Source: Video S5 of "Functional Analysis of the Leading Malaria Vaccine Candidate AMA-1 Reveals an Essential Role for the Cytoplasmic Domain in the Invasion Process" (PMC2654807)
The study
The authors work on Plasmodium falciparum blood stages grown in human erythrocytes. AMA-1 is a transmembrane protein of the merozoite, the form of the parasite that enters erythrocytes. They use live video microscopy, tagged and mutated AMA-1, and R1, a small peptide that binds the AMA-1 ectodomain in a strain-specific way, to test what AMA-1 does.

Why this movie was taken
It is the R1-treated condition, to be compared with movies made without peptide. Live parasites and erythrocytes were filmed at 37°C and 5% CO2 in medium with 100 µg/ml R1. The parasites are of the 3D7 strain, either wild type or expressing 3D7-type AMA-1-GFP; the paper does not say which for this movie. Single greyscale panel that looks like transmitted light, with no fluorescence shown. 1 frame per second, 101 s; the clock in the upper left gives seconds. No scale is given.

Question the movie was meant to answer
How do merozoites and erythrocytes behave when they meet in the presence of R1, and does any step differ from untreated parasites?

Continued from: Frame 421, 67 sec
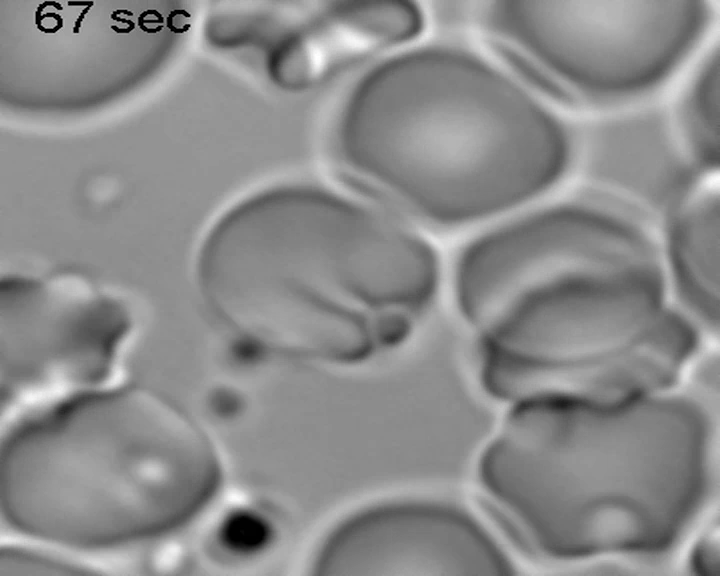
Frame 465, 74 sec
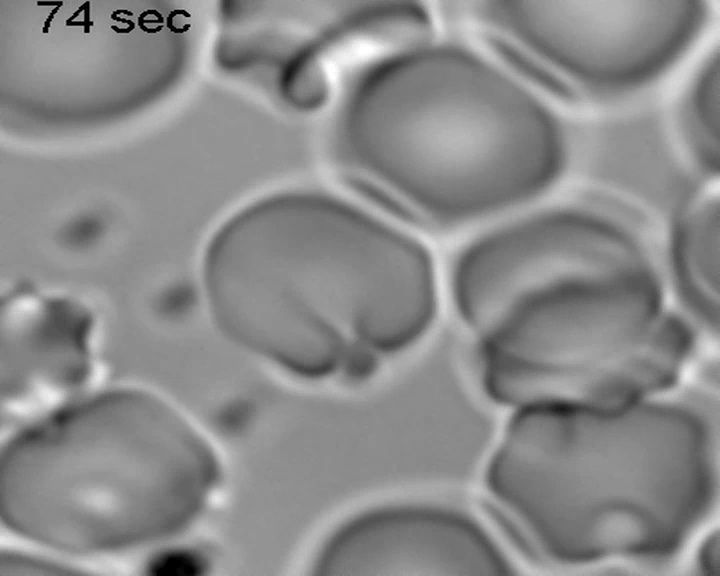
The smooth neighbour's membrane is now drawn toward a single point at its merozoite, yet the parasite gains no ground 68 seconds after dispersal. The two creases shorten and converge just ahead of it, and rounded lips frame a heart-shaped notch. Such puckering suggests a small, firm attachment, probably at the apex, although the apex itself cannot be seen. The whole parasite sits at the notch mouth, if anything slightly farther out than at 67 sec. The host may be springing back around a held contact, with some cell rotation, rather than being penetrated.

The second merozoite on this cell behaves differently: it travels along the margin, presses into or overlaps it at 69–71 sec, stands whole beside it at 72 sec and lies about 1 µm clear by 74 sec. The rim is smooth again, so that contact was brief and reversible.

On the lower erythrocyte, pale bodies and stripes shift within seconds, probably merozoites rolling over the surface and blurring as they leave focus. With R1 present, one attachment therefore persists while others fail, and none visibly progresses to entry.

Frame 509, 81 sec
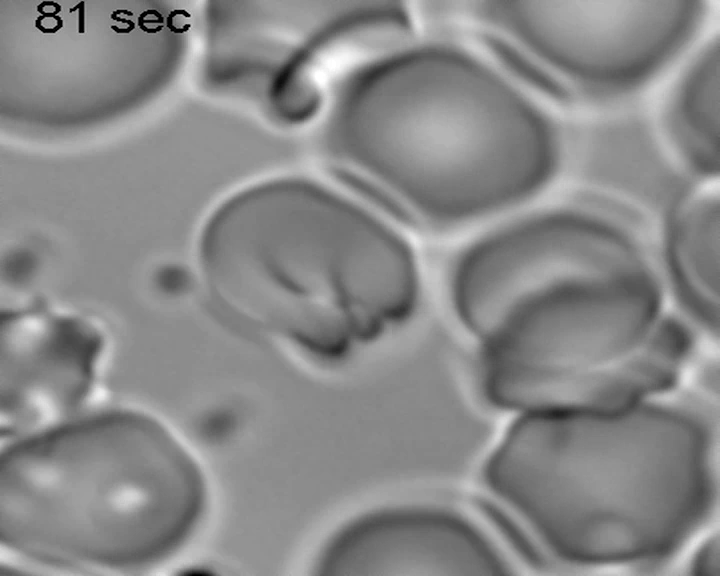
The merozoite on the smooth neighbour again drives a strong distortion of its host, without visible entry 75 seconds after dispersal. At 74–75 sec it is a whole body at the notch mouth. From 76 sec it nestles against one lip, and by 80–81 sec the single pucker has broken into several small lobes, with long folds running back into the cell. The opposite side of the margin thins to a faint rim, so the erythrocyte is probably tilting or curling around the contact. This weakens my earlier idea that the host was springing back.

The merozoite can be followed from second to second into the middle lobe at 81 sec, where its outline merges with the host's. It is probably being wrapped, since no constriction or vacuole supports invasion, but hidden entry cannot be excluded.

Nearby free merozoites make little headway. The one beside this cell almost vanishes at 80 sec and is sharp again at 81 sec, so it is probably bobbing through focus. Two pale bodies still shift across the lower erythrocyte, consistent with rolling or host turning.

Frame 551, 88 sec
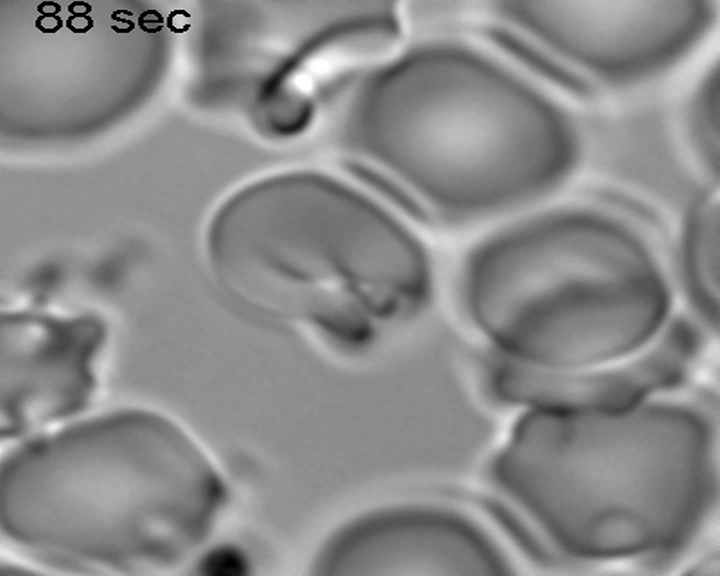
The smooth neighbour holds its merozoite in a deep pocket of folded membrane, still without visible entry 82 seconds after dispersal. Its lobes sharpen rather than relax, and the middle one stands out as a small round knob, probably the parasite itself, between two larger lips. This makes hidden entry less likely, although a host bleb could look similar. The knob lies deeper because the lips extend past it, and no vacuole appears. The host is probably continuing to curl around a fixed attachment, with the long folds anchored close to it.

The ruffled erythrocyte now looks compact, with several short bumps along its edge. This may be echinocytosis, the crenation that follows merozoite attack and that R1 does not prevent in other work (PMC4344246), but the cell was folded from the start and lies partly out of view.

Other contacts remain mobile. The free merozoite beside the smooth cell drifts about 2–3 µm away and blurs. On the lower erythrocyte, the pale bodies converge by 83 sec and then scatter, while a dark body appears at the rim at 85 sec and sits in a small point by 88 sec, perhaps a tethered merozoite.

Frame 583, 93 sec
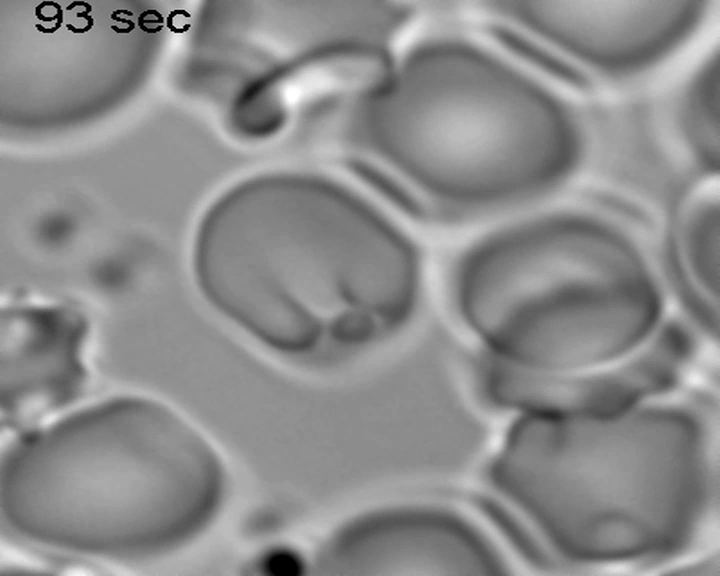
The smooth neighbour abruptly lets its folded membrane spring back, leaving its merozoite at the surface, still without visible entry 87 seconds after dispersal. The pocket holds until 90 sec, then its lobes merge at 91 sec. By 92 sec the faint side of the margin has filled out and the erythrocyte is broad and rounded. Nearby cells stay similarly focused, so this is probably real elastic recoil of the spectrin-backed membrane as the pulling or wrapping eases.

By 93 sec an oval body just over 1 µm across, probably the whole merozoite, sits in a small notch where the remaining creases converge. The contact thus outlasts the large deformation, without a vacuole or clear narrowing. The body lies about 1 µm from where the knob stood at 88 sec, but the creases run toward both, so the knob was probably this parasite, carried along as the host unfolded.

The lower erythrocyte loses its rim body by 90 sec and its pale bodies by 91 sec, and its outline smooths; detachment or rolling out of view is likelier than several sudden entries. With R1 present, deformation reverses without visible invasion.

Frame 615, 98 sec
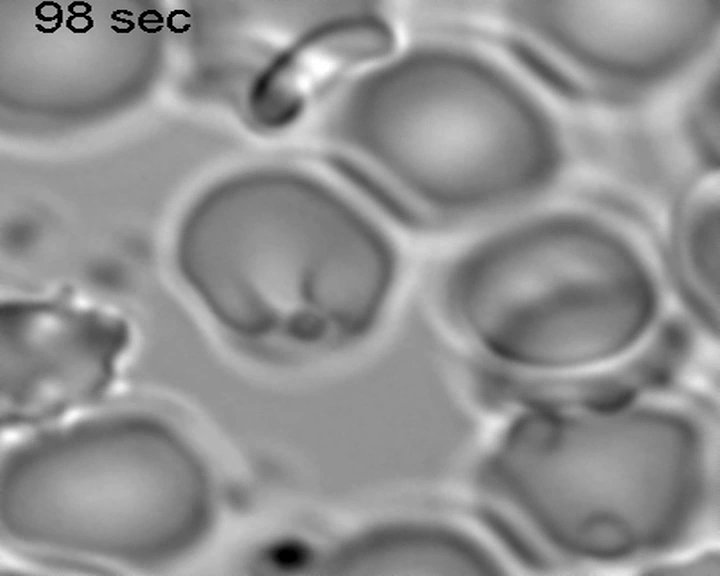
The merozoite on the smooth neighbour pulls its host into another deep fold, then the membrane springs back, with no visible entry 92 seconds after dispersal. The creases lengthen at 94 sec with the whole parasite between them; at 95 sec the nearby margin thins, breaks into lobes and takes in the parasite as a small middle knob. By 96 sec the outline is round again, and at 97–98 sec a whole body just over 1 µm across sits between two short creases. The same parasite is therefore wrapped and exposed again within about two seconds, in a repeating cycle. Such quick reversal suits an elastic spectrin-backed membrane strained at a held contact, perhaps by intermittent parasite motor force, though host tilting could contribute. The parasite neither narrows nor moves steadily inward, so R1 appears to leave adhesion and deformation intact.

The ruffled erythrocyte stays compact and bumpy, which may be echinocytosis. The further erythrocyte near the overlapping pair keeps the rounded pale body it had before egress, so that body says nothing about these merozoites. The two free merozoite-like bodies drift without engaging a host.

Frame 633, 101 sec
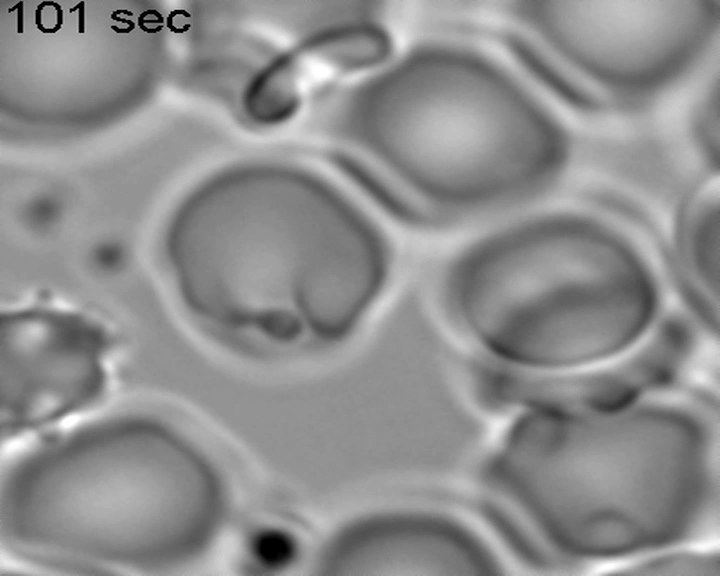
The merozoite on the smooth neighbour is still attached and still reshaping its host at the end of the movie, with no visible entry 95 seconds after dispersal. Through 99 sec it sits between two creases. At 100 sec one crease flattens while the other stays, and by 101 sec the oval parasite, just over 1 µm across, has a thin dark strand linking it to the host margin. The strand may be a membrane tether or a fold seen edge-on. The parasite is not narrowed, and no vacuole is visible, so the host has probably swung again around a held contact. The two free bodies merely drift.

Overall, egress, adhesion and strong deformation persist with R1, and reorientation probably does. In an untreated movie of the same study, one merozoite crosses its host's rim in about 10 seconds with only slight deformation and stays inside as a round body; nothing here does that. In other work, R1 occupies the RON2-binding groove of AMA-1 and blocks its binding to the RON complex, leaving apical contact but no functional junction (PMC3380929). A failure between apical attachment and junction formation fits, although one egress cannot prove it.

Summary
A *P. falciparum* schizont completes egress at about 3–6 sec, scattering merozoites onto neighbouring erythrocytes and leaving a haemozoin-containing residual body. Normally, adhesion and host deformation lead to apical orientation, a tight junction and motor-driven entry. AMA-1, which R1 binds, acts at junction formation: R1 fills the groove that would hold RON2 (PMC3380929).

The merozoites here reach hosts within seconds and probably adhere, but most contacts are mobile and reversible. Small bodies shift over the smooth and lower erythrocytes, indent their rims (45–47 and 60–61 sec) and come away or pass from view. Some of this could be host rolling or passive drift.

One merozoite stays beside the smooth erythrocyte from about 36 sec. It probably turns its narrow end to the host (42–49 and 56–58 sec) and rests in a shallow notch. Between 58 and 59 sec the host suddenly buckles around it. The parasite lies at a heart-shaped pucker at 74 sec and in a folded pocket at 81–90 sec. The membrane recoils by 92 sec, folds again at 95 sec and recoils by 96 sec. At 101 sec the parasite is still at the surface.

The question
Largely answered for this egress. With R1, merozoites still leave the schizont (3–6 sec), contact erythrocytes (13 sec), adhere, probably reorient (42–58 sec) and deform their host strongly (59–64, 74, 81–88 and 95 sec). No entry is visible by 101 sec. In other work, untreated merozoites spend about 9–13 seconds before entry and 10–11 seconds entering (PMC4344246). In an untreated movie of the same study, one crosses the rim in about 10 seconds with little deformation and remains inside. Here the persistent merozoite is intact at 47, 74 and 101 sec, with no visible constriction or vacuole.

The step that differs is therefore probably junction formation or the entry that depends on it, after apical attachment. The apex is inferred from shape, junctions are not resolved, some hosts are partly out of view, and one egress cannot establish that R1 caused the failure.

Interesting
1. The smooth erythrocyte folds and recoils repeatedly around one contact (59–64, 81–92 and 94–96 sec), after a quiet hold. The merozoite motor may be pulling against an elastic membrane without a junction to convert force into entry. I am fairly sure of the cycles, less of their cause, because the host may tilt. Without R1, cytochalasin D removes most strong deformation (PMC4344246); adding it together with R1, filmed in three dimensions, would test this.

2. Blocked contacts may still crenate the host. The ruffled erythrocyte looks compact and bumpy by 81–101 sec, but my confidence is low because it was folded before egress. The smooth host does not crenate by 101 sec, about 42 seconds after its deep fold began. In another R1 movie of the study, a similarly folded host crenates roughly that long after folding, so this movie may simply end too soon. R1 leaves echinocytosis intact in other work (PMC4344246). Longer filming would settle it.

3. One contact persists while others on the same host fail, and its creases converge on the parasite at 74 sec, with a thin strand at 101 sec. It may be apically attached, whereas the others bind by their sides. This is a moderate guess. Apical and RON markers with super-resolution or electron microscopy could check it.

